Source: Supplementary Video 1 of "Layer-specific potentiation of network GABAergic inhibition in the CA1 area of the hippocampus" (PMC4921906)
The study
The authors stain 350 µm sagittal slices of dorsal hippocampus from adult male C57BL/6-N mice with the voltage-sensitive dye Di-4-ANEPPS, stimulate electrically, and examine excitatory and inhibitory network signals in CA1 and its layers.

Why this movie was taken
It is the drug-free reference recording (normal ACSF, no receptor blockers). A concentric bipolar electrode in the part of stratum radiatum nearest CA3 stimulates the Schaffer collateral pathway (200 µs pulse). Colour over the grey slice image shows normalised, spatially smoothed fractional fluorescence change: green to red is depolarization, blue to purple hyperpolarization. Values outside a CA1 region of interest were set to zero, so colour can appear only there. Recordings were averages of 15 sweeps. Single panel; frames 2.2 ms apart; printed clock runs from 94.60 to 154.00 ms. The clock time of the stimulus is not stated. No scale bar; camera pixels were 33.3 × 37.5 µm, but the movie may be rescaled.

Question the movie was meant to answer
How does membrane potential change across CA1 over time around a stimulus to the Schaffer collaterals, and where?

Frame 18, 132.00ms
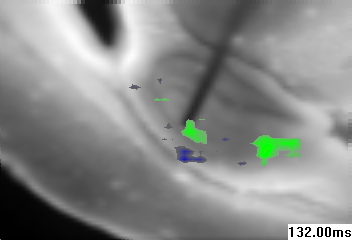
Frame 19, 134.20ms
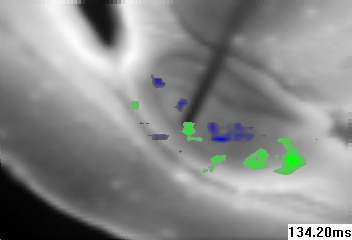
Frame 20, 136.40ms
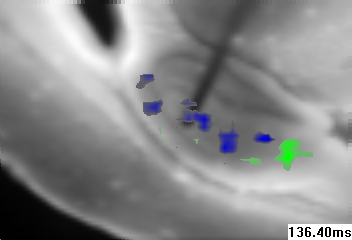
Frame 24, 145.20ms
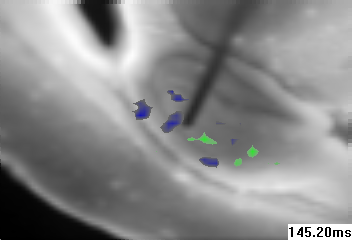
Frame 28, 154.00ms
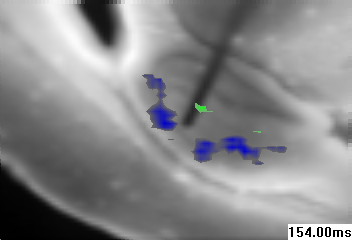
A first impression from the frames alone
Depolarization gives way to patchy net hyperpolarization over the same strip, still large when the movie ends. Seen: from 134.20 ms, hyperpolarized patches occur in every frame and mostly fall where cells had been excited. They cover more of that region than at rest and are most extensive at 154.00 ms. Established: Schaffer collateral stimulation recruits feedforward and feedback interneurons, and GABA-A then GABA-B currents can last tens to hundreds of ms. Inference: an evoked network inhibition that excitation masks early. The notes report that the companion recording, which lacks the large depolarization, shows hyperpolarization around the tip from about 114 ms, which supports masking. Afterhyperpolarization is an alternative if cells fired. Patch shapes still change every 2.2 ms, so noise contributes.

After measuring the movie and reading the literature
Weak inhibition follows excitation in hippocampal CA1
About 30 ms after a shock excites a strip of hippocampus, in one recording the strip tips slightly and patchily below its resting voltage, most simply because inhibition outlasts excitation, which is textbook behaviour.

A shock to the Schaffer collaterals excites CA1 neurons and releases GABA. Excitation is fast and inhibition slower, so the membrane may briefly fall below rest. Does the drug-free movie show this, or noise? The cause cannot be tested directly: no blocker, no-stimulus sweep or raw trace accompanies this tail, and only one drug-free recording is supplied.

What is seen is modest. Blue patches occur in 10 of 10 frames from 134 to 154 ms. Within the strongly excited strip they cover 15% on average against 5.6% at rest. Blue exceeds warm colour in 9 of 10 frames and is never below it at the main threshold; at stricter thresholds this falls to 7 and 8 of 10. Six of 10 frames exceed all nine rest frames pooled from three movies, four of 10 at the stricter thresholds.

Several measurements go against the stronger reading. Sliding the strip mask elsewhere does as well in 13-15% of positions at three thresholds, so confinement to excited tissue is not established. Patches scarcely persist between frames, and area does not trend upward; 'still large' rests on the last frame. The late map resembles inhibition and depolarization maps equally, with a partial correlation of 0.19 for inhibition.

The main support is timing. In the same slice with glutamate receptors blocked, the strip is net blue in 10 of 10 frames of the same interval, 48-79%. Inhibition is therefore available there, and earlier in the drug-free movie excitation would hide it. The paper shows that this isolated signal needs sodium channels and GABA-A receptors and is not significantly changed by a GABA-B blocker. That the drug-free tail is the same signal is inference, about 0.7. GABA-B gains no support, and feedforward or feedback inhibition cannot be singled out, because Video 3 blocks those routes. Afterhyperpolarization and drift remain untested; Video 3's final frames are still net blue, residual inhibition or drift. The picrotoxin movie is another slice, and its long depolarization would conceal a tail.

The paper does not discuss the dip in the passages read, but Fig. 1b and 1e baselines sag slightly below zero, and Fig. 1e extracts the GABAergic component. All six main figures and Figs S1-S2 were viewed. The nearest independent paper, PMC4271495, already imaged depolarization followed by net hyperpolarization at 44 ms in mouse CA1 slices; PMC3823620 showed EPSP then IPSP across CA1 dendrites. Nothing established here is left as new: a small, noisy, probably GABA-A tail.

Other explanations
(a) Threshold noise alone (about 0.15). For: Jaccard 0.03-0.20; 3-4 of 10 frames no more negative than own rest, 4-6 of 10 no more than pooled rest; shift test 13-15%. Against: sign is never negative in 10 frames at the main threshold and pooled p is 0.004-0.012, though frames are not independent.

(b) Drift or local baseline offset (about 0.1). For: no no-stimulus sweep; spatial confinement unproved; Video 3's last 12 frames are still net blue in 12 of 12 at the main threshold (1.3-31.9%), which may be residual inhibition (the paper gives 200-250 ms) or drift. Against: bleaching lowers Di-4-ANEPPS fluorescence, which displays as depolarization here; 0 V and background traces stay near zero (Fig. 2). The distal end is not blue, a weak control because its residual depolarization could mask an offset.

(c) Afterhyperpolarization (about 0.1 as main cause; plausible contributor). For: cells probably fired, and the tail maps to depolarization as well as to inhibition. Against as sole cause: inhibition is present at this site without glutamate transmission. Untested in these movies; Video 2 cannot exclude it.

(d) GABA-B (under 0.1, overlapping the above). CGP55845 does not significantly change the isolated signal (4 slices). Untested with transmission intact.

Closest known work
NEAREST: PMC4271495 (passages opened): dye imaging of mouse CA1 slices after radiatum stimulation. Depolarization at 4-12 ms, net hyperpolarization in stratum oriens at 44 ms, slow return; the fast hyperpolarization coincides with an intracellular IPSP. Same: sequence, preparation, method, similar timing. Differs: net hyperpolarization there is in oriens while radiatum only becomes less depolarized; here it is in patches in CA1 near the electrode, layer not tested. Left as new: nothing established.

PMC3823620 (passages opened): single dye-filled CA1 pyramidal cells; Schaffer EPSP then disynaptic hyperpolarization in almost all dendritic subregions; bicuculline removes the hyperpolarizing signal. Differs: single cells, not population.

PMC4921906 (source, opened): isolated GABA-A fIPSP, same slice.

PMC6207578, PMC4731501, PMC10481167 (searched by keyword; the last had no match): CA1 dye imaging, nothing closer in the passages returned.

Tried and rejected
Growth to the end: no significant area trend. Stable patches: rejected, low Jaccard. Confinement to the excited strip: mask-shift test not passed at three thresholds. Unique match to the isolated-inhibition map: partial r 0.19, no better than the depolarization map. Per-frame enrichment: overlaps rest frames. Picrotoxin movie as a clean negative control: different slice, tail would be hidden. Video 3 end as a quiet reference: still net blue. Not run: digitizing Fig. 1 traces (dip read by eye), layer segmentation.

